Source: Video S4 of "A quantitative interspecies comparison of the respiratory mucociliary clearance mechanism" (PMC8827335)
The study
The authors use high-speed reflection microscopy on freshly excised, unwashed tracheas from cow, pig, sheep, rabbit, turkey and ostrich to measure ciliary beating, surface waves and mucus transport.

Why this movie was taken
It is one of four example recordings, here of turkey trachea (central region, anterior wall), kept at 30 °C and over 95% humidity. There is no stain: light reflected from the air-mucus interface shows modulations of the mucus surface, not individual cilia. Puffball spores (about 3.5 µm) blown onto the mucus serve as tracer particles; other debris can also act as tracers. Images are dynamically filtered and slightly contrast enhanced. Single grey panel, cranial end up, 10x objective, field about 456 µm wide. Most recordings in the study were made at 500 frames per second; the rate of this file is not stated. An elapsed-time label starts at 0.000 s. Scale bar 100 µm.

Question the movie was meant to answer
What do the mucus surface and the particles on it do over time, and if anything moves, in which direction and how fast?

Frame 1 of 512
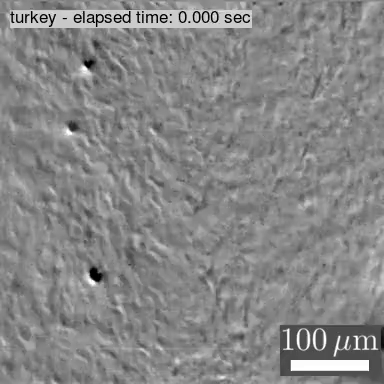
The turkey's tracheal lining is a self-cleaning surface: multiciliated cells carry hundreds of motile cilia each, bathed in a thin periciliary fluid, and secretory cells supply the mucus above them. In airways generally, each cilium makes a stiff power stroke whose tip engages the mucus and a bent recovery stroke through the fluid below. Neighbouring cilia beat slightly out of phase, giving metachronal waves, and the asymmetry of the stroke drives mucus and trapped particles toward the larynx, which would be the cranial end here. Dynein motors burn ATP to power this, so the excised tissue can keep working without nerves or blood flow if kept warm and humid.

The cilia themselves are hidden; reflection reports the slope of the mucus surface they deform. That surface is already finely corrugated, with short oblique ridges roughly 10–20 µm long on one side of the field and weaker, less ordered relief on the other, probably the imprint of locally coordinated patches of cilia beneath. Three particles sit on the mucus, and a fourth, larger dark body is cut off by the opposite field edge, probably all spores or debris; the three dark spots, about 12–17 µm across, are much wider than a 3.5 µm spore, perhaps because of clumping or a meniscus. One frame cannot establish beating or transport; the tracers' displacement will test whether surface activity moves mucus, and where.

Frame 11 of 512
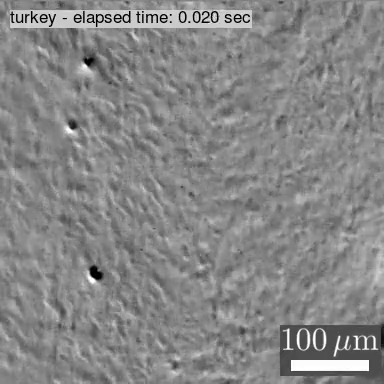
The cilia under the mucus are evidently beating: within 20 ms the fine relief has largely been redrawn, with ridges near the upper two particles fading while others form beside them, whereas the particles keep their shapes and spacing. Relief that changes this much faster than the particles move is a travelling or pulsating deformation, not texture simply carried along with the mucus. Dynein-driven strokes in phase-shifted patches of cilia probably push the surface up and let it fall. The interval is likely only a fraction of one beat, so the frequency cannot be read yet. Where the relief can still be matched, it has shifted cranially, at roughly 170–200 µm/s, which is faster than the particles and hints at waves running the same way as the transport.

All three particles have shifted cranially by about 2–3 µm with little sideways movement, as expected if one cohesive mucus layer carries them. That is roughly 85–140 µm/s, but the step is small enough that a within-beat to-and-fro could contribute; sustained displacement over several beats must confirm net clearance. The clock advances 2 ms per frame, confirming 500 frames per second.

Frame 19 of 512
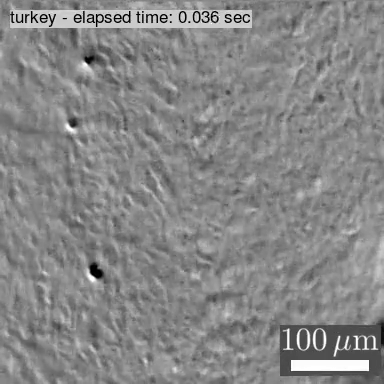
The mucus layer is still being carried cranially, and the ciliary drive shows no sign of reversing. All three particles advance together by about another 2.5 µm in 16 ms, with their spacing unchanged; over the 36 ms so far they average roughly 115–145 µm/s. Steady advance in two successive steps makes a brief to-and-fro less likely. If these cilia beat at 10–20 Hz, as in many warm airway epithelia, the 36 ms so far still covers less than one cycle.

The cilia keep remoulding the surface, but gradually. Between the two lower particles, a pair of oblique ridges stays traceable throughout, sharpening and lengthening into crests tens of micrometres long, while a rounded swelling develops nearby and neighbouring ridges fade. Such crests probably form where adjacent ciliated cells reach similar phases and lift the mucus together; a local difference in mucus thickness could also shape the swelling. As it changes form, the relief on both sides and in the middle again shifts cranially at about 180–220 µm/s, faster than the mucus, as a wave running toward the larynx would.

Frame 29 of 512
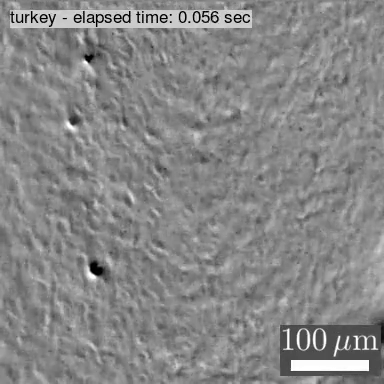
The cilia keep driving the mucus cranially as one sheet: over 20 ms the three particles advance roughly 2–3 µm, about 100–155 µm/s. Their spacing hardly alters, although the middle one also drifts about a micrometre sideways. Around 7–8 µm of progress in 56 ms without reversal strengthens the case for net clearance, though at the assumed 10–20 Hz this is still about one beat or less.

The paired crests between the lower particles now break into shorter ridges, and the nearby swelling flattens, probably as adjacent ciliated patches fall out of step and their combined lift is lost. Fading of the broader patches and lines may instead reflect the dynamic filter. One compact bump persists and shifts only a few micrometres, so it could be a mucus lump carried along rather than a wave crest.

Ridge orientation varies across the field, oblique on both sides and flatter between, suggesting that local coordination differs. Single crests break up too soon to follow far, but the relief as a whole continues to move cranially at about 165–225 µm/s, ahead of the mucus.

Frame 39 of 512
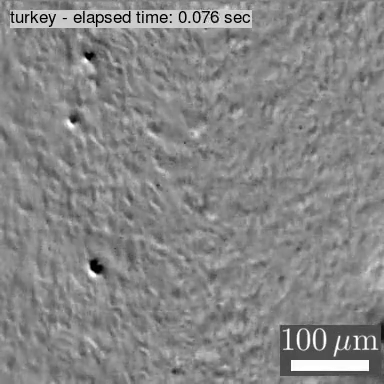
The cilia keep carrying the mucus sheet toward the larynx without a visible pause. All three particles advance cranially by another 2–3 µm in 20 ms, roughly 95–155 µm/s, with little sideways drift and nearly constant spacing. Total progress is now about 10 µm in 76 ms. At the assumed 10–20 Hz that spans roughly one beat, so steady progress fits many out-of-phase cilia sharing the load of one cohesive layer.

Between the lower two particles, patches of cilia probably pass through different phases: a short oblique crest sharpens and then softens, while new dimples and swellings arise farther toward the middle of the field, where the surface had been smooth. The compact bump I thought might be a carried mucus lump loses its sharp rim, then vanishes within about 20 ms while the particles carry on, and a fresh one appears several micrometres caudal to it. It is therefore more likely lifted from below. One such crest lasts too briefly to give a beat frequency, but pooled over the 76 ms so far the relief advances cranially at about 190–230 µm/s, up to twice the mucus speed, so the waves run with the transport rather than against it.

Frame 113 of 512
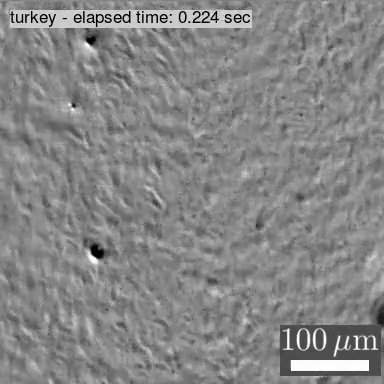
The cilia's drive now adds up to sustained clearance. Over 148 ms the three particles travel another 17–20 µm toward the larynx, about 120–135 µm/s, without visible reversal. A tiny speck on the opposite side of the field moves cranially at a similar rate, so the mucus there is also being carried, and probably as part of the same sheet.

The cilia also reveal their rhythm. Across the field the relief turns into its opposite after about 37 ms and comes back, partly, after about 74 ms, which fits beating near 13–14 Hz. A dark streak beside the lowest particle shows the same pulse: it lasts up to about 40 ms, fades, and returns roughly 72 ms later. The 224 ms so far is then about three beats, so a within-beat to-and-fro can no longer explain the transport.

The middle particle's dark spot holds at about 12 µm until about 0.17 s, then shrinks to 6 µm in some 50 ms while the other two hardly change. Wetting and surface tension could be drawing it deeper and flattening its meniscus, supporting the earlier suspicion that menisci exaggerate particle size; a change in local surface tilt would look similar.

The relief keeps advancing cranially, faster than the particles, so these brief lifts are probably crests of waves that run with the transport.

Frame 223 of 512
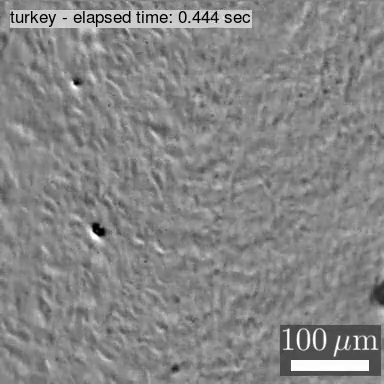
The cilia keep the mucus moving toward the larynx as one coherent sheet. Over 220 ms the middle and lower particles advance about 26–30 µm (roughly 120–135 µm/s), their spacing changing by only a few micrometres. The larger particle cut off by the opposite edge, some 300 µm away, advances about 25–27 µm too. Patches with differently oriented relief therefore share one transport rate, probably because cohesive mucus averages their out-of-step strokes.

The middle particle's dark spot has widened again to about 10 µm, so its earlier shrinkage was not steady engulfment; changing local surface tilt or meniscus shape is likelier.

The cilia lift the mucus in brief local pulses: a rounded swelling just cranial to the lowest particle forms and fades within tens of milliseconds. Near the caudal edge, a dark dimple recurs in place after about 72–76 ms, whereas drifting mucus would have moved it roughly 9 µm. That favours forcing from below at about 13–14 Hz, and the relief across the whole field again repeats at 74 ms, so the dimple is probably one spot in a field-wide ciliary rhythm.

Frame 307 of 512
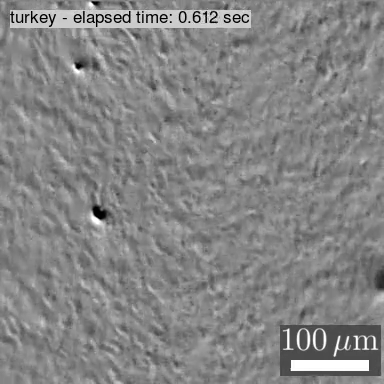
The ciliated lining sustains clearance at an almost unchanged rate. Over 168 ms the middle, lower and far-side particles each advance about 19–22 µm toward the larynx (roughly 115–130 µm/s), and the uppermost one is leaving at the cranial edge.

The relief keeps its broad layout: ridges slope in opposite directions, each about 45° off, on the two sides and lie flatter between. About 75–80 µm of mucus transport since the start has not displaced this layout, so it probably reflects how the cilia are coordinated. The waves fit it: they run cranially everywhere but lean toward mid-field on the more ridged side, square to the ridges there.

Individual crests are brief. Beside the middle particle, paired wavy crests lengthen to about 50 µm, then largely fade within about 25 ms, probably as neighbouring patches come into step and drift out again. The caudal dimple returns once more, more faintly, about 72 ms after its last appearance, and then slides cranially well ahead of the mucus. The field-wide relief repeats at 74 ms too, so a beat near 13–14 Hz is holding.

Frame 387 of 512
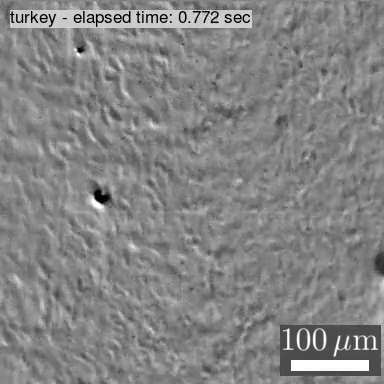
The cilia keep clearing mucus at the same pace: over 160 ms the middle, lower and far-side particles each move about 20–22 µm toward the larynx (roughly 120–135 µm/s), and the uppermost one has left the field. The middle and lower particles keep their spacing while both drift only 1–2 µm sideways, so the mucus is still behaving as one cohesive layer. Sustained, this rate would be about 7–8 mm per minute.

The overall ridge layout survives after roughly 90–100 µm of total transport, supporting an origin in the ciliated tissue below. Within it, one short oblique crest between the two particles stays recognisable for about 40 ms, and a curved crest lengthens to tens of micrometres caudal to the middle particle. Neighbouring patches probably hold a similar phase briefly. Neither crest alone shows where it is going, but the relief as a whole moves cranially, faster than the mucus, and leans toward mid-field on the particles' side, while repeating every 74 ms.

The middle particle's dark spot has narrowed again, consistent with a changing meniscus or surface tilt rather than engulfment.

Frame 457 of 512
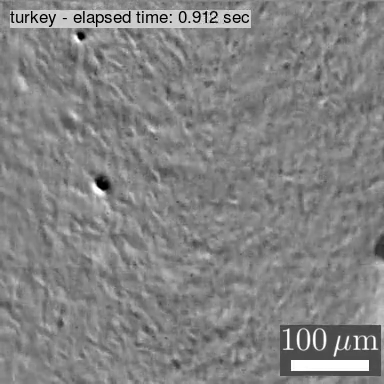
The cilia still clear mucus cranially without faltering: over 140 ms the middle and lower particles advance about 15–18 µm (roughly 110–130 µm/s) with almost fixed spacing. The far-side particle gains about 18–21 µm, but the field edge cuts it off and its outline shifts, so a difference this small is no evidence that the sheet shears.

Neighbouring patches briefly lift the mucus together just caudal to the middle particle, where short ridges link over about 20–30 ms into a sinuous crest some 60–90 µm long. It breaks up within another 10–20 ms, probably as phases diverge. Between the particles, a short ridge seems to slip about 10–15 µm toward mid-field in 65 ms; since that is nearly one beat, successive crests may have been mistaken for one. The direction is nevertheless plausible: on this side the relief as a whole travels obliquely, cranially and toward mid-field, at about 170–260 µm/s, whereas in the middle of the field and on the far side it runs almost straight cranially.

The lower particle's notch fills in while its speed holds, so meniscus reflection probably shapes that outline.

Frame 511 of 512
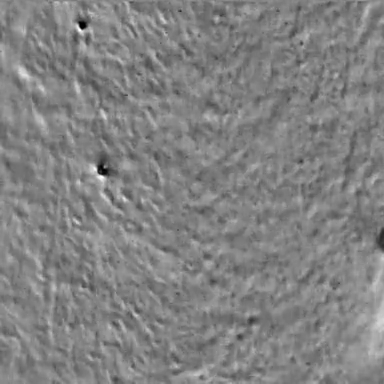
The cilia sustain clearance to the end of the recording. In about 108 ms the middle particle moves another 14 µm or so toward the larynx, close to 130 µm/s. The lower one appears to gain about 18 µm and the far-side one only 8–11 µm, but the lower one's outline is changing and the far-side one is clipped at the edge, so these differences do not show separate speeds. Over about 1 s the mucus has travelled some 125–135 µm in one direction, without visible reversal.

Beneath it, ciliated patches probably still come briefly into step: an oblique crest between the particles lengthens to about 50 µm in some 20 ms, then breaks within 10 ms. Farther out, a bright swelling strengthens around 0.91 and 0.965 s and again at the very end, near 1.02 s. Pulses about 56 ms apart would mean 17–18 Hz there, faster than nearly all of the field, whose relief still repeats at about 72 ms (near 14 Hz). The swelling also creeps cranially at about the mucus speed, so carried relief may be mixed with the beat. Elsewhere the relief keeps running cranially ahead of the particles.

The lower particle's dark spot narrows mainly in the last 40 ms, again fitting a shifting meniscus.

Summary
The turkey's tracheal lining clears itself by coupling beating cilia to a continuous mucus layer. The cilia are hidden, but the surface relief they probably create is remade within 20–30 ms and partly returns every 74 ms or so, a rhythm of about 13 Hz seen across the whole field. The mucus beneath the tracers moves more slowly and evenly.

From 0 to 1.02 s, the mucus carries its particles toward the larynx without visible pause or reversal. The lowest particle travels about 125–135 µm, and the middle one nearly as far with almost fixed spacing. The uppermost particle keeps pace until it leaves at about 0.64 s. A larger particle some 300 µm away, already at the field edge at the start, follows a nearly straight track at about 124 µm/s. The mucus therefore behaves as a cohesive sheet, probably averaging many out-of-phase strokes.

Above the cilia, crests tens of micrometres long form and break within tens of milliseconds, probably as neighbouring patches gain and lose synchrony. Taken together they run cranially, with the transport. The overall ridge layout stays in place while the mucus passes over it.

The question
The movie answers the transport part clearly. Mucus moves cranially at about 120–135 µm/s (7–8 mm/min); part of that range comes from the scale bar and stated field width differing by about 8%. The middle and lower particles also drift some 9–12 µm toward mid-field, placing their path about 4–6° from straight cranial.

The surface-wave part can be answered statistically, though not from single crests. The relief oscillates at a median 13.4 Hz, with most of the field between 10 and 16 Hz and a weaker second harmonic near 26 Hz. The cow and sheep recordings, processed the same way, peak near 10 and 16 Hz instead, so the peak is not produced by the filtering. The waves run cranially in all zones, leaning toward mid-field by about 30–45° on the more ridged side and by some 10–25° on the far side. Their spacing is roughly 22–30 µm and their speed about 150–250 µm/s. The speed is the least certain, since wavelets fade within about one wavelength and the value depends on how long they are followed. A published account of this study reports that in birds transport and waves align with the trachea and travel at similar speeds, unlike in mammals (PMC12929315). The direction here agrees; this recording suggests waves somewhat faster than the mucus.

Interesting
1. Ridges slope oppositely on the two sides, each about 45° off, and flatten between, forming a broad arc open toward the larynx that survives over 100 µm of transport. The waves travel roughly square to these ridges, so they converge slightly on mid-field while net transport stays common. I am confident of the layout and wave lean, less of the cause. Staining basal bodies for cilia orientation would test whether the cells themselves are turned.

2. Recurrence at 74 ms appears field-wide, and locally in a caudal dimple and in a streak beside the lowest particle. One swelling near the field edge pulses about every 56 ms, faster than nearly all other places. The common rhythm is well supported; the fast spot rests on two intervals. Recording at several temperatures would show whether both scale as ciliary beating should.

3. The middle particle's dark spot shrinks from 12 to 6 µm within about 50 ms, recovers to about 13 µm by 0.6 s, narrows once more and widens again, while its speed holds. Its meniscus or local surface tilt probably fluctuates without altering its coupling to mucus. Confidence is moderate; tracking fluorescent beads while measuring surface height would separate tilt from sinking.

